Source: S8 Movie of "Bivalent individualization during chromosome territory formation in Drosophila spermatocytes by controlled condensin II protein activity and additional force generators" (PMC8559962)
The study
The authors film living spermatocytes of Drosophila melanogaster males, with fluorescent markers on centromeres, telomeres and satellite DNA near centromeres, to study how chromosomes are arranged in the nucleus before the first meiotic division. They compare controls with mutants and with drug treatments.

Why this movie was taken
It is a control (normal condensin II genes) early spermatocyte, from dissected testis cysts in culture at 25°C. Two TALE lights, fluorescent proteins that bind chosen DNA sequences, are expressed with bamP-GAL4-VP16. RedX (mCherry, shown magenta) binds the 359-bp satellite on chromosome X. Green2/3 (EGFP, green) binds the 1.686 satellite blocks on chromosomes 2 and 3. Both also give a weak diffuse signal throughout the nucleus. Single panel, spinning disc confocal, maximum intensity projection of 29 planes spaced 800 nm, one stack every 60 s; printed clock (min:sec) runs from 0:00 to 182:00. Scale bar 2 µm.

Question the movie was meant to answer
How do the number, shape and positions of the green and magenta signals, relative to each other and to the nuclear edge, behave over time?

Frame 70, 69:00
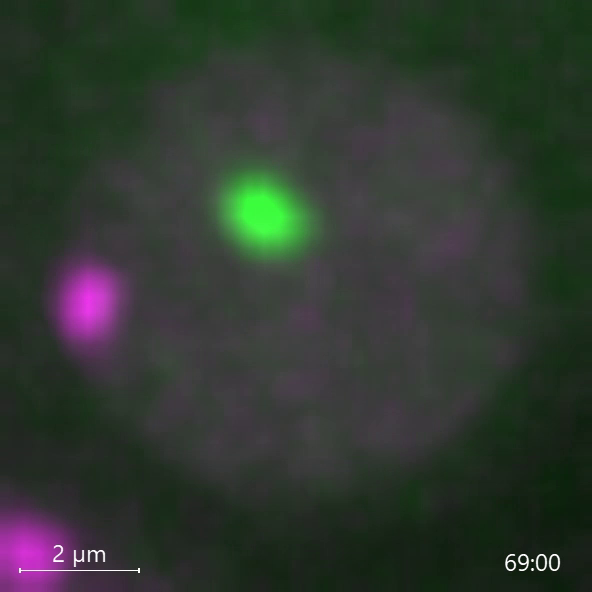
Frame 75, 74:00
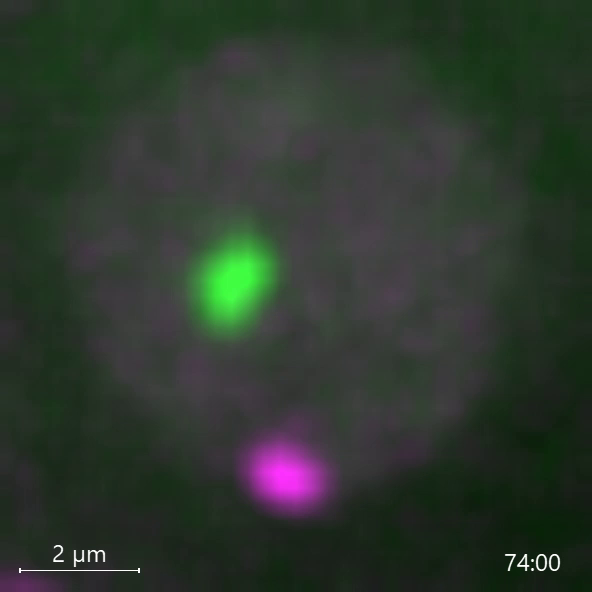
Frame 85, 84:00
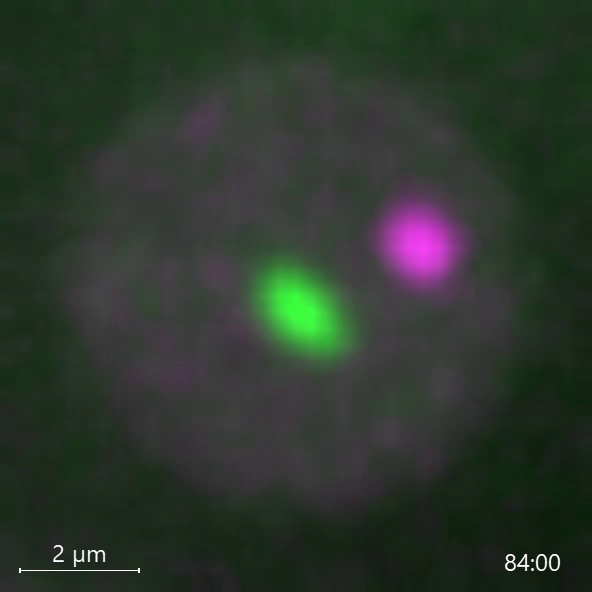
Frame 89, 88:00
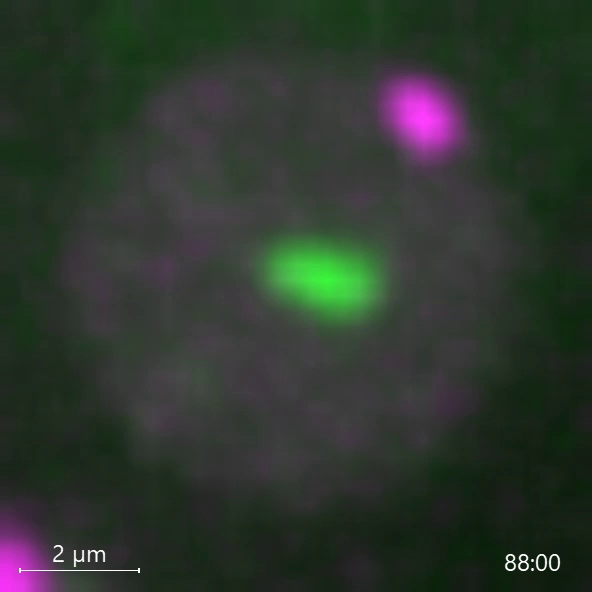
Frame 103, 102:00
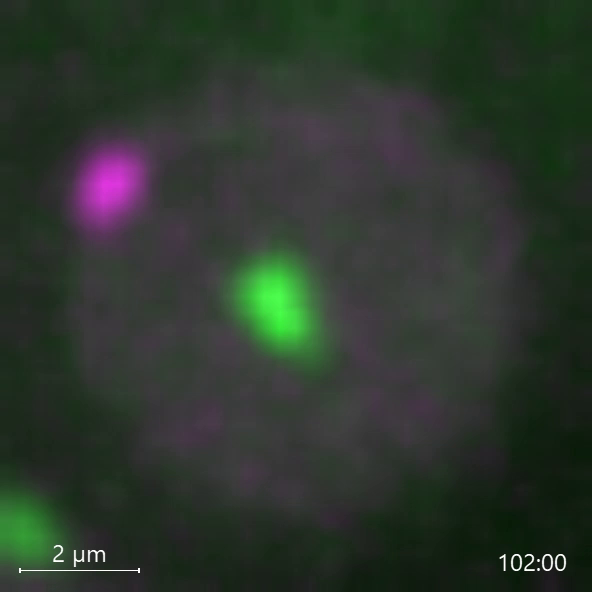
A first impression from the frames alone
Sustained one-way circulation of about 1.5 turns in 54 min, hidden by the step-by-step notes. Seen: between 69:00 and 115:00 the X satellite passes in order through every side of the autosomal cluster and returns to nearly the same direction, about one full revolution. It then continues the same way past the cluster to the opposite side by 123:00. Brief reversals (84:00, 100:00, 115:00) are small beside the net turn. The bar axis of the autosomal cluster is also similar at 69:00 and 115:00, as expected after a full turn. Over 0:00-12:00 the net sense was the opposite, about 130 degrees. Inference: the drive has long handed bouts with occasional switches, not just random back-and-forth pulls. This corrects the earlier reading of turning as merely irregular. Part of the last half-turn crosses the projected face, so its path is less certain.

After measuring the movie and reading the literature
Young sperm-cell nuclei turn, sometimes one way
In three young fly sperm-forming cells (one normal, two mutant) the X-chromosome marker circles the nucleus and the marked autosomes partly turn with it; steady one-way turning is clear in only one of the three, a mutant cell, and is not proven in the normal one.

Three tests this claim needs could not be run: rotation in three dimensions, comparison with the cell outline, and rotation under cytoskeletal inhibitors. The one that could be run here, persistence against a random walk, came out weak for this control cell.

In this normal early spermatocyte the X-chromosome satellite sits near the nuclear edge and the autosomal satellites form one central cluster. The first reader saw X go round one and a half times in 54 minutes. Tracking confirms the first turn: +353 degrees between 69 and 115 min, with no back-excursion over 41 degrees. The extra half turn is unsafe, because at 119-121 min X crosses the projected face near the cluster, where bearing loses meaning.

The supporting clue, that the cluster's axis looks alike at 69 and 115 min, does not show a full turn. The axis turned about 200 degrees with X until 91 min, then slightly back while X advanced another 113 degrees. The second part is X moving separately, or a tilt that a projection cannot resolve.

The sturdier result is that the markers turn partly together, in 3 of 3 cells (this control and two condensin II mutants): cluster axis and X bearing are correlated minute by minute (r 0.40 to 0.75, none of 2,000 shifted controls as high, X blanked). Coupling is near one-to-one in the mutants at wide separation but about half in the control, where it is absent or weak in two other intervals. The surrounding haze stays in place, so in-plane rotation of the field is unlikely; whole-cell turning is not excluded.

Handed turning is shown in 1 of 3 cells and 0 of 1 control. In S10 (Cap-H2cc1/Df) X goes clockwise about three turns between 60 and 200 min (a check, p = 0.00025 for 100 min). S9 shows no significant bias after cleaning. In the control a random walk gives as much winding in 5-11% of runs, area tests give p from 0.01 to 0.08, and after cleaning the strongest window is the early opposite turn, not the claimed one. The reader's "long handed bouts with switches" is therefore not established here.

The paper appears to plot this cell in Fig 6C, as distances; it reports speeds and faster XY4 phases, not turning, in the parts read; Fig 7 was read only as text. Unidirectional nuclear rotation is known in mouse spermatocytes, where it needs microtubules, and nuclear rotation in the female fly germline. What may be new is this motion in fly spermatocytes; its cause is untested.

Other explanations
1. Isotropic rotational random walk. For: 3D step autocorrelation only 0.06-0.11 at one minute; a walk with the same steps gives the observed best 46-54 min winding in 5-8% of runs, and 530 deg in 54 min in about 11%; window chosen after looking. Against: S10. About 65% sufficient for the control cell, about 10% for S10.
2. Whole-cell turning inside the cyst. For: cortex not marked. Against: only in-plane field rotation is made unlikely by the fixed haze. Cannot be separated from nuclear turning; about 30%.
3. X moves alone round a stationary cluster. For: 91-115 min, X +113 and axis -28 deg; control slope about 0.5. Against: green follows X at 69-91 min and minute by minute in all three cells. A contribution is likely; as sole cause about 10%. Alternatively 91-115 min is a tilt about an in-plane axis, since X moves in to 1.8 um around 95 min.
4. Tracking, drift or projection artefact. Bearing relative to green removes translational drift. Inflates the last half turn.
5. Green axis pulled by magenta bleed-through. Not supported: correlation remains with the X disc blanked.
6. Microtubule, dynein or LINC drive. Not testable here. The paper reports colcemid does not block territory formation (S8 Fig) but shows no rotation measurement.

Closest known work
Nearest opened: PMC4263375 (passages): live mouse spermatocytes show unidirectional rotation of the whole nucleus plus random telomere movement, suppressed by nocodazole. Same kind of motion; differs in organism, telomere attachment and tested microtubule dependence.
PMC8559962 (source, opened): same movie; X peripheral, green central, faster XY4 phases in S2; no direction or co-rotation in what was read.
PMC9140367 (review, passages): microtubule-linked nuclear rotations in the Drosophila female germline via Klaroid/Klarsicht (Christophorou 2015, itself not found or opened).
PMC9359577 (passages): territories in Drosophila spermatocytes; the only "rotation" hit is a rotated display.
PMC6096571 (not opened): chromosome movements in cultured mouse testis tubules.
Left as new: co-turning of X and autosomal satellites in Drosophila spermatocytes (3 cells), one of them with a three-turn one-way run. No such report was found in the searches, which cover titles and abstracts of open papers only.

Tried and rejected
Winding angle as main test of persistence: rejected, because passes near the centre add about 180 deg whatever the motion; replaced by signed swept area with sign-flip nulls. A null limited to windows without a polar pass gave p = 0.002, but its threshold was set after seeing the data, so it is not relied on.
Results against the finding: whole-movie net turning in the control z = 0.2 to 1.0 raw, -0.25 cleaned; cleaned control windows p = 0.08 (46 min), 0.06 (54), 0.24 (100), 0.41 (145), the best 46- and 54-min ones starting at 0 min; 10-min block autocorrelation about 0 in the control. Cleaning drops 20 control steps, some probably real fast moves, so it may be too strict. S9: p = 0.03-0.08 for 46-100 min windows raw with green reference, 0.12-0.42 with nuclear reference, 0.25-0.41 cleaned, so not counted. S9 and S10 nuclear segmentation was unreliable (S10 diameter 10.9 um), so green-referenced tracks were preferred.

